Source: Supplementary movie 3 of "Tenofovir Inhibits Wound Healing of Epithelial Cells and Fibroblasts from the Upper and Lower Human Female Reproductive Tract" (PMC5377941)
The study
The authors culture primary epithelial cells and fibroblasts from the human female reproductive tract (hysterectomy tissue), scratch the cell layers, and test whether the antiretroviral drugs tenofovir (TFV) and tenofovir alafenamide affect what follows.

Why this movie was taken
It is the drug-treated member of a pair; Supplementary movie 2 shows untreated cells. Endometrial epithelial cells were grown in a 96-well plate, given TFV at 1 mg/ml (the study's protocol is 24 h before the scratch, with drug kept in the medium), scratched with a 20 µl pipette tip and placed immediately in an IncuCyte Zoom imager (10X objective). Single grey panel without colour; no fluorescent marker is described. The printed clock runs from day 0, 0:00 to day 1, 0:00 (24 h). The methods give one image every 2 h for these cells, but about 25 distinct frames over 24 h suggest about 1 h; the interval is unsure. No scale bar.

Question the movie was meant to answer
How do the scratched area and the cells bordering it behave over 24 h in the presence of TFV?

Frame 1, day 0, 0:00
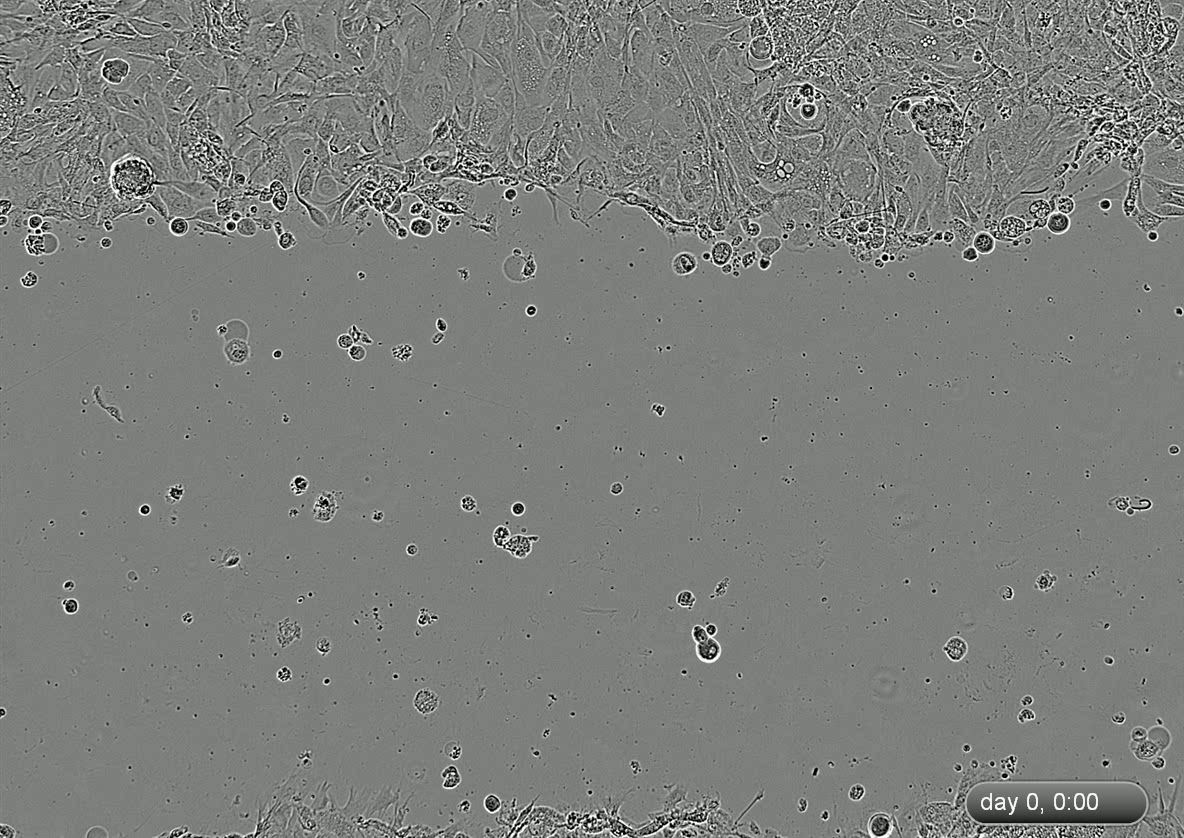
Primary human endometrial epithelial cells form the sheet being tested here. In the uterus such cells line the lumen, held together by junctions and anchored to matrix, and they re-cover the surface after menstruation or injury. In other wounded epithelia, loss of neighbours and damage signals such as ATP and calcium prompt border cells to extend actin-driven lamellipodia, grip the substrate and pull followers into the gap within hours; division contributes later. Tenofovir, a nucleotide analogue, becomes a diphosphate that blocks HIV reverse transcriptase. At 1 mg/ml, a high dose, it might also disturb host processes such as mitochondrial function, and the experiment asks whether exposed cells can still close a wound.

The sheet has just been torn and repair has not visibly begun. Behind the main margin, flattened polygonal and elongated cells remain attached and closely packed, with some denser clumps, so a day of drug has not stripped the layer. The border itself is ragged, lined with crumpled, retracted and rounded cells, as mechanical tearing would produce. The gap holds only scattered round cells, fragments and a few pale, balloon-like blebs that suggest membrane damage, and only a fringe of the opposite margin is in view. Scratch and drug injury cannot be separated in this frame alone.

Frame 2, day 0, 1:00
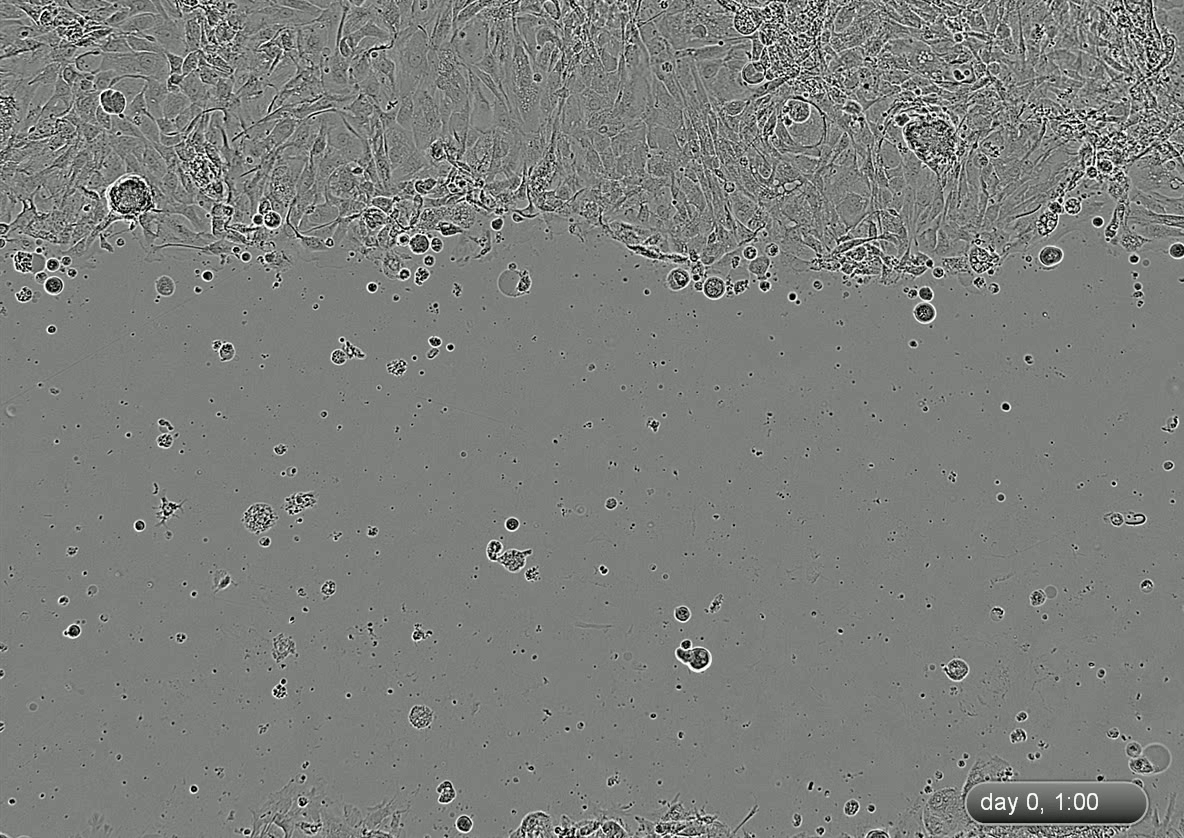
The border cells are already re-spreading into the gap within an hour of the tear. About half of the apparent advance is field drift, because marks in the bare area shift too, but relative to those marks the left and middle margin has still gained up to about one rounded cell's diameter, and the right margin less. The crumpled cells along the margin now look flatter, and some carry thin, faint veils at the free edge, consistent with early lamellipodia. Probably the cells are recovering from the tear, resealing membranes and rebuilding actin and substrate contacts, while they begin to move. Simple elastic relaxation after the scratch could give part of the same look.

Some rounded cells along the border have been displaced or lost, and a round cell in the gap no longer shows its large bleb, which either burst or was retracted. One granular cell left in the gap has become spiky, either gripping the substrate or shrinking as it dies. Behind the edge, the layer stays attached, so TFV has caused no obvious collapse in this first hour.

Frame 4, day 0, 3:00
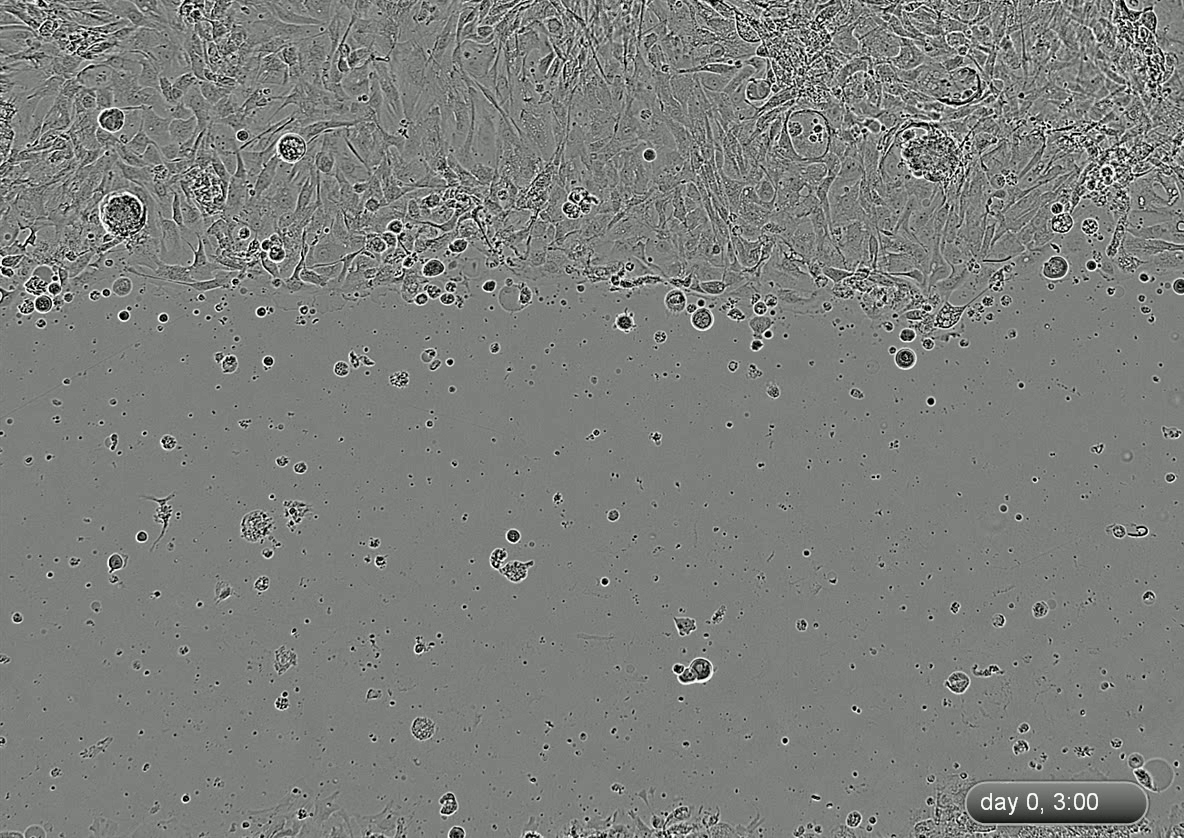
The border cells are now clearly crawling, so TFV-exposed cells can still start closing the wound. After about half a rounded cell's diameter of field drift is discounted, the margin has advanced again, by roughly one such diameter on the left and middle, furthest where a shallow notch has filled in. Large clumps deeper in the layer barely moved relative to marks in the gap, so the sheet is being extended from its front, with followers apparently stretched behind. The pace has not dropped since the first hour, which fits active lamellipodial traction better than elastic relaxation, which should fade with time. The faint veils at the free edge support this, although the molecules are not visible. Several rounded cells at the border moved with the margin, probably pushed or carried along.

In the gap, the spiky cell now sends out long processes and a granular cell near it has become angular. Renewed adhesion now seems likelier than dying shrinkage for both. A large round cell newly seen within the layer could be dividing, detaching or simply settled there. The opposite margin shows no clear advance.

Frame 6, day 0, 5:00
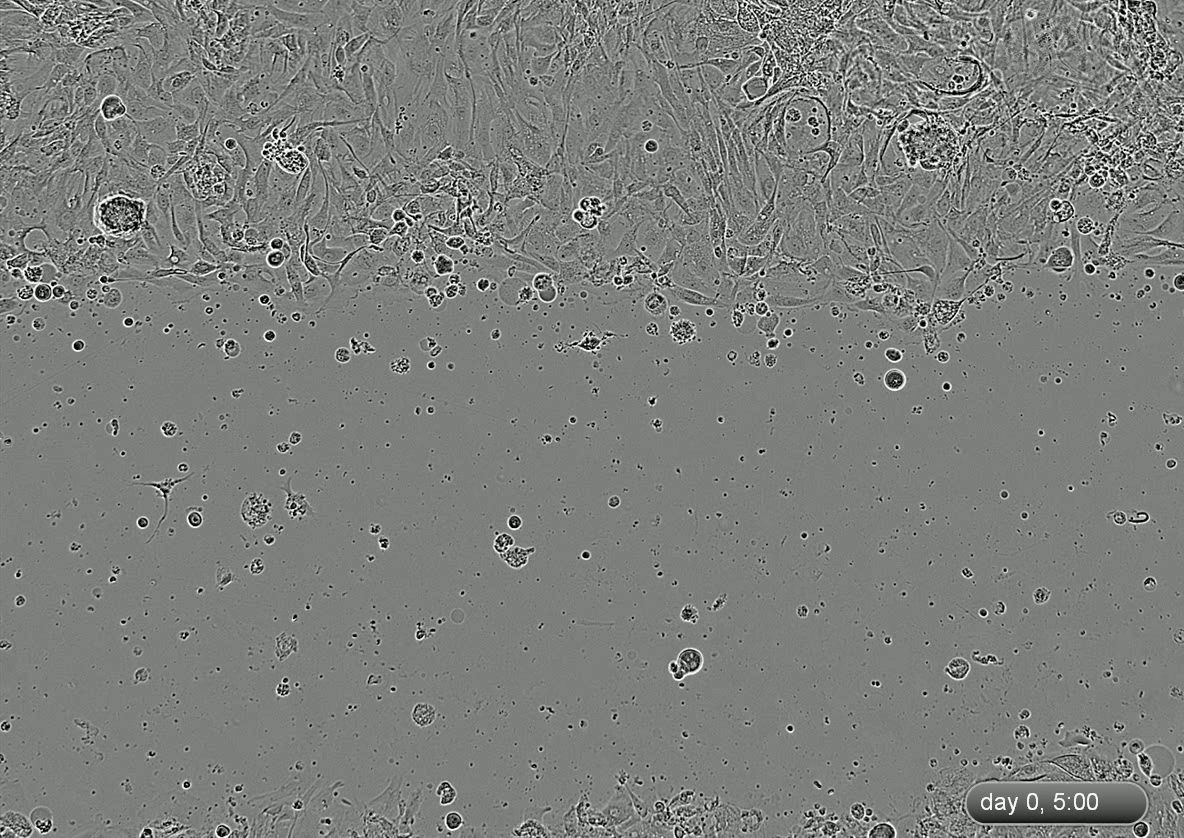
The TFV-exposed sheet keeps closing the wound slowly, by steady crawling. The field has drifted back, so the margin looks almost still, yet against marks in the bare area it has advanced by roughly a cell width or less on many stretches. Flattened cells with thin, faint fronts now lie ahead of some crumpled and rounded border cells, consistent with lamellipodial traction from attached cells. A large clump just behind the edge also shifted toward the gap while deeper ones kept pace with the substrate, so pulling probably reaches some followers. The opposite margin now shows fan-shaped, spread cells, more than drift alone seems to explain.

Fate is mixed elsewhere. The large round cell within the layer has broken into a cluster of blebs, which favours death over division; scratch, drug or ordinary turnover could be responsible. In the gap, the spiky cell has extended its processes and moved slightly toward the sheet, its granular neighbour also sends out a process, and a star-shaped cell has spread near the margin. A dark round cell nearby slid several cell widths across the gap without spreading, so it is probably not attached.

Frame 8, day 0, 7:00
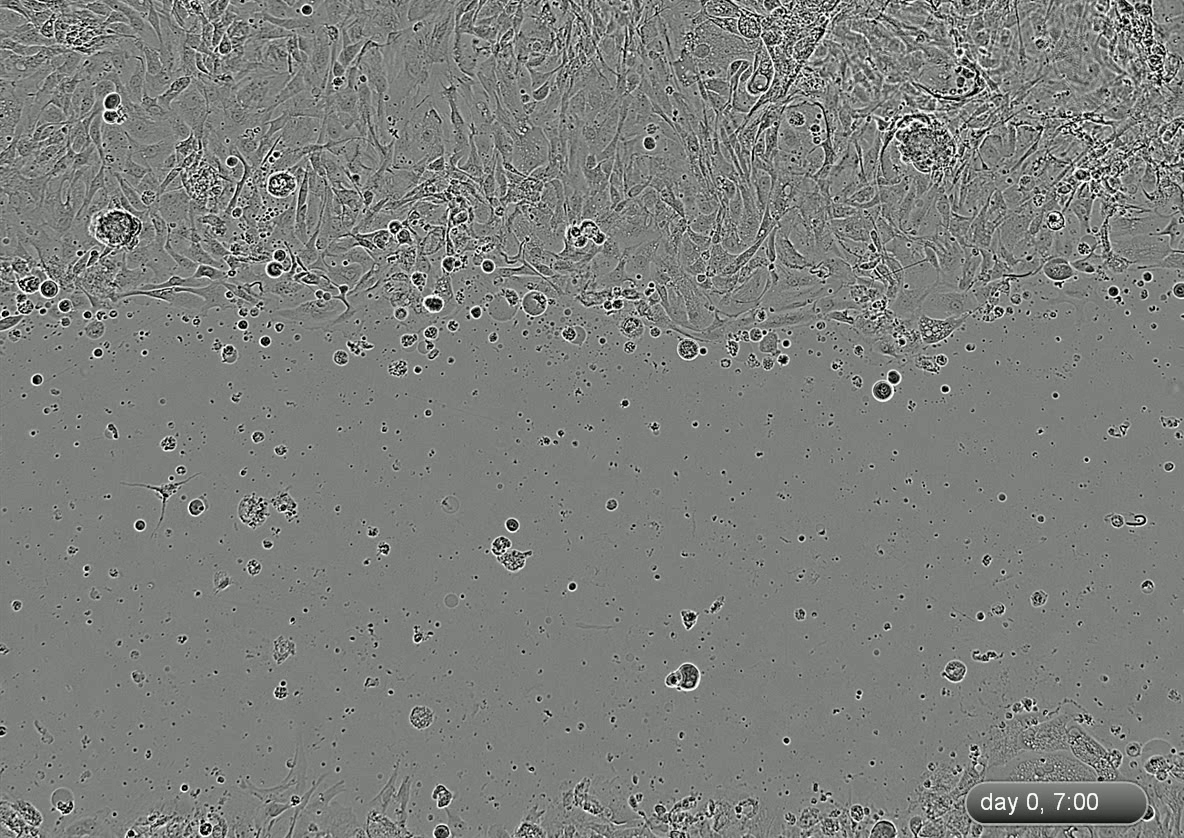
The border cells keep hauling the TFV-exposed sheet into the gap. After a very small field drift is discounted, stretches of the left and middle margin have gained roughly a cell width, while the right side gained less. A broad, fan-shaped cell with a thin, smooth front now leads on the left, and elongated cells lie along the middle edge, consistent with lamellipodia in front and tension along the margin. The left clump behind the edge again shifted toward the gap but the deeper right one barely did, so pulling reaches followers unevenly.

The opposite margin now clearly advances too: a large, flat, domed front has spread at its right end, while neighbours send out slender processes.

Loose cells fare worse. The star-shaped cell near the margin rounded up, so its spreading did not last; the long-armed cell stays attached without migrating. In the layer, one blebbed cell left a compact body amid scattered fragments, probably dying. Another round cell became a pair, but one member looks blebbed, so fragmentation is as plausible as division.

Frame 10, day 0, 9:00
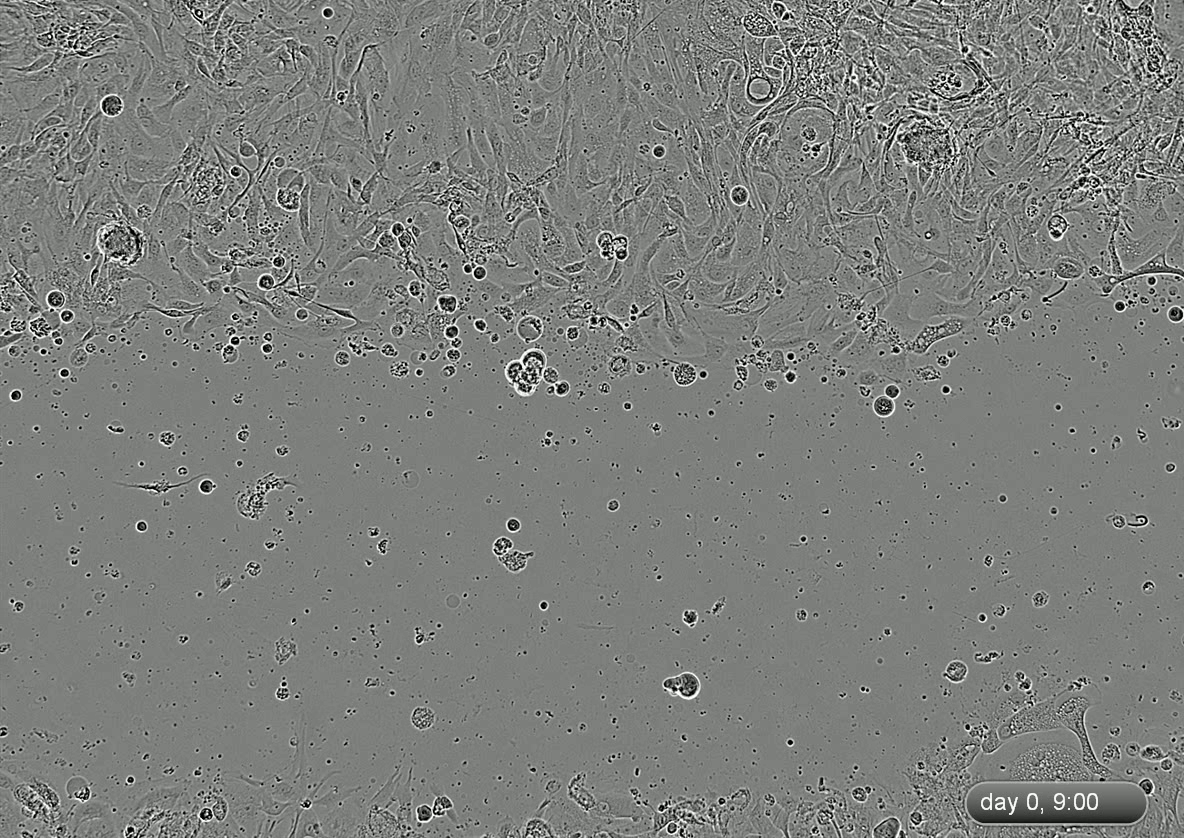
The border cells still carry the TFV-exposed sheet forward at a slow, steady pace. With almost no field drift this time, the left and middle margin gained up to about a cell width, and rounded cells ahead of it moved outward as well, probably pushed or carried. The left clump again shifted toward the gap while the deeper right one stayed put, so traction still reaches followers unevenly. Across the gap, a cell arching over the large domed front has become thicker and concave-edged as its tip edged forward, which suggests actomyosin tension between adhesions.

The long-armed loose cell lost one arm and became a two-ended spindle, still without clear net migration. Its granular, spiky neighbour has reached a larger granular body and spread against it, so at least one loose cell regained enough grip to move.

Injury continues alongside repair. The compact body left by the earlier fragmenting cell raised a large, smooth blister, favouring membrane failure. The earlier round pair is now a single body, giving no support for division. A bubbly cluster several cells across appeared at the middle margin within an hour, on nearly bare ground, so it most likely floated in and settled.

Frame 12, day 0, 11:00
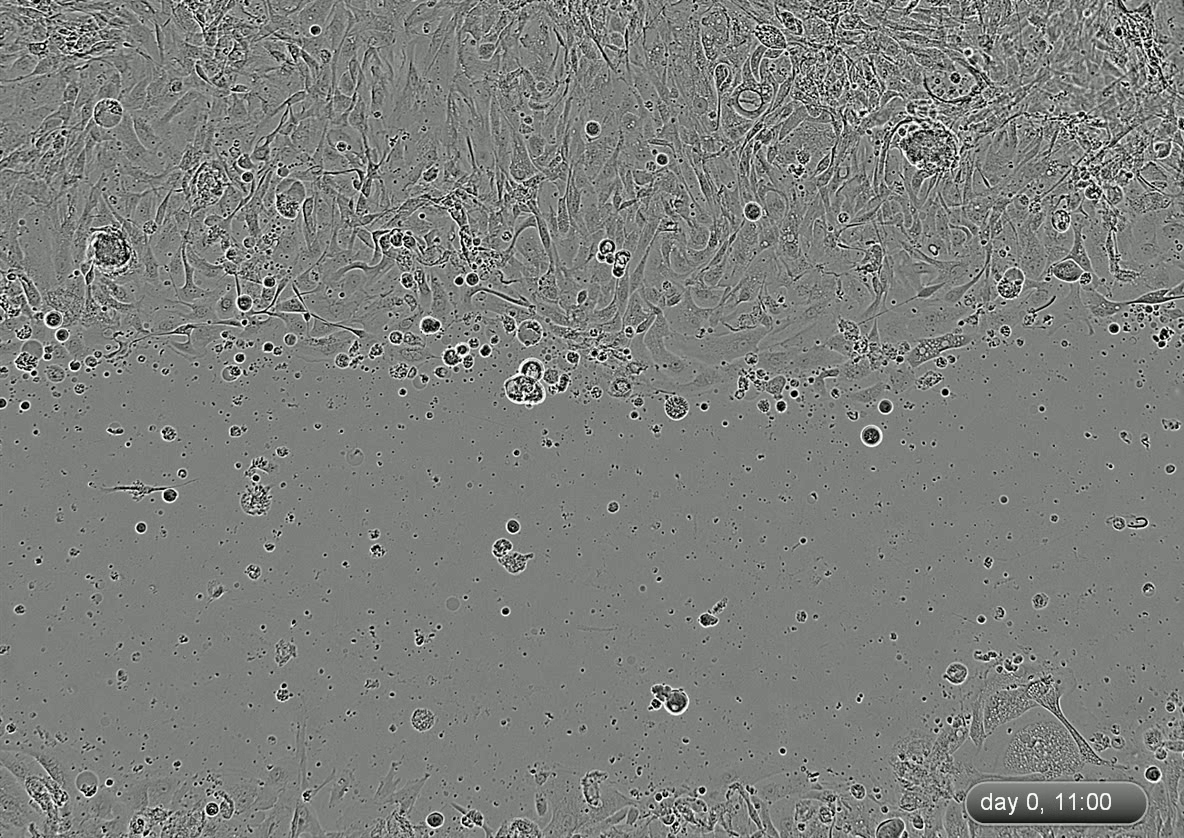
The TFV-exposed border cells are still pulling the sheet forward without an obvious stall, and the right side, which had lagged, now joins in. Field drift is negligible, so the gain is real: broad, flat cells along the middle and right edge moved forward by up to about a cell width. Rounded cells ahead of them moved out by a similar amount, probably pushed or carried. On the left, elongated cells form a thin chain along the margin, suggesting tension there, though no actin cable can be seen. The left clump advanced slightly; the deeper right one hardly did.

Across the gap, the domed front pushed outward while one limb of the arching cell stretched into a thin strand, which supports tension between adhesions.

The two-ended loose cell has now shifted along its axis, so it can migrate a little. The bubbly cluster compacted into fewer, larger spheres and moved with the margin, so it is probably attached to it, alive or dying. In the layer, the blistered cell keeps its blister, and the dark round body left from the earlier pair has swollen into a pale ball with its contents pressed to one side. Both look like failing membranes, so injury persists locally.

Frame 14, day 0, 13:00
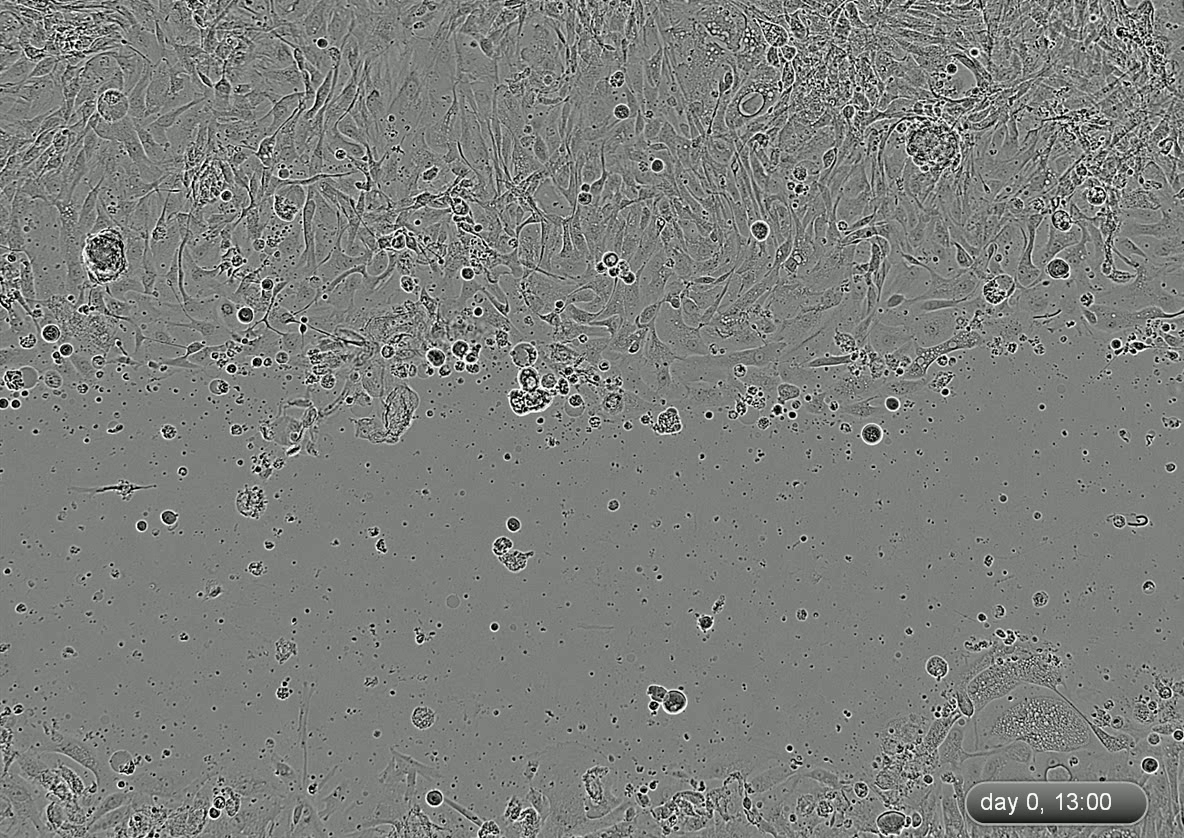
The TFV-exposed sheet is still crawling, but the apparent tongue at the left-middle margin is probably not new migration. A crumpled, translucent sheet of material reached the gap within an hour, trailing out-of-focus matter, and then shifted back against the margin. That is too fast for crawling and fits a loose, torn cell sheet or debris settling. Around it, the genuine gain is modest: the attached bubbly cluster moved out by a fraction of a cell width, and flat cells followed. The left clump edged forward while the deeper right one stayed put.

The opposite margin advanced most. The domed front pushed farther into the gap, and the arching cell traded its thick tip for a broad, granular cap with a thin right limb, so protrusion now probably outweighs contraction there.

The loose spindle moved on along its axis, which strengthens the case for migration. A tapered cell behind the right margin rounded up, entering mitosis or losing adhesion. The blistered cell keeps a pale, thin-walled bubble capped by a crescent of granules, so it has not recovered, and a large round cell ahead of the middle margin has begun to bleb.

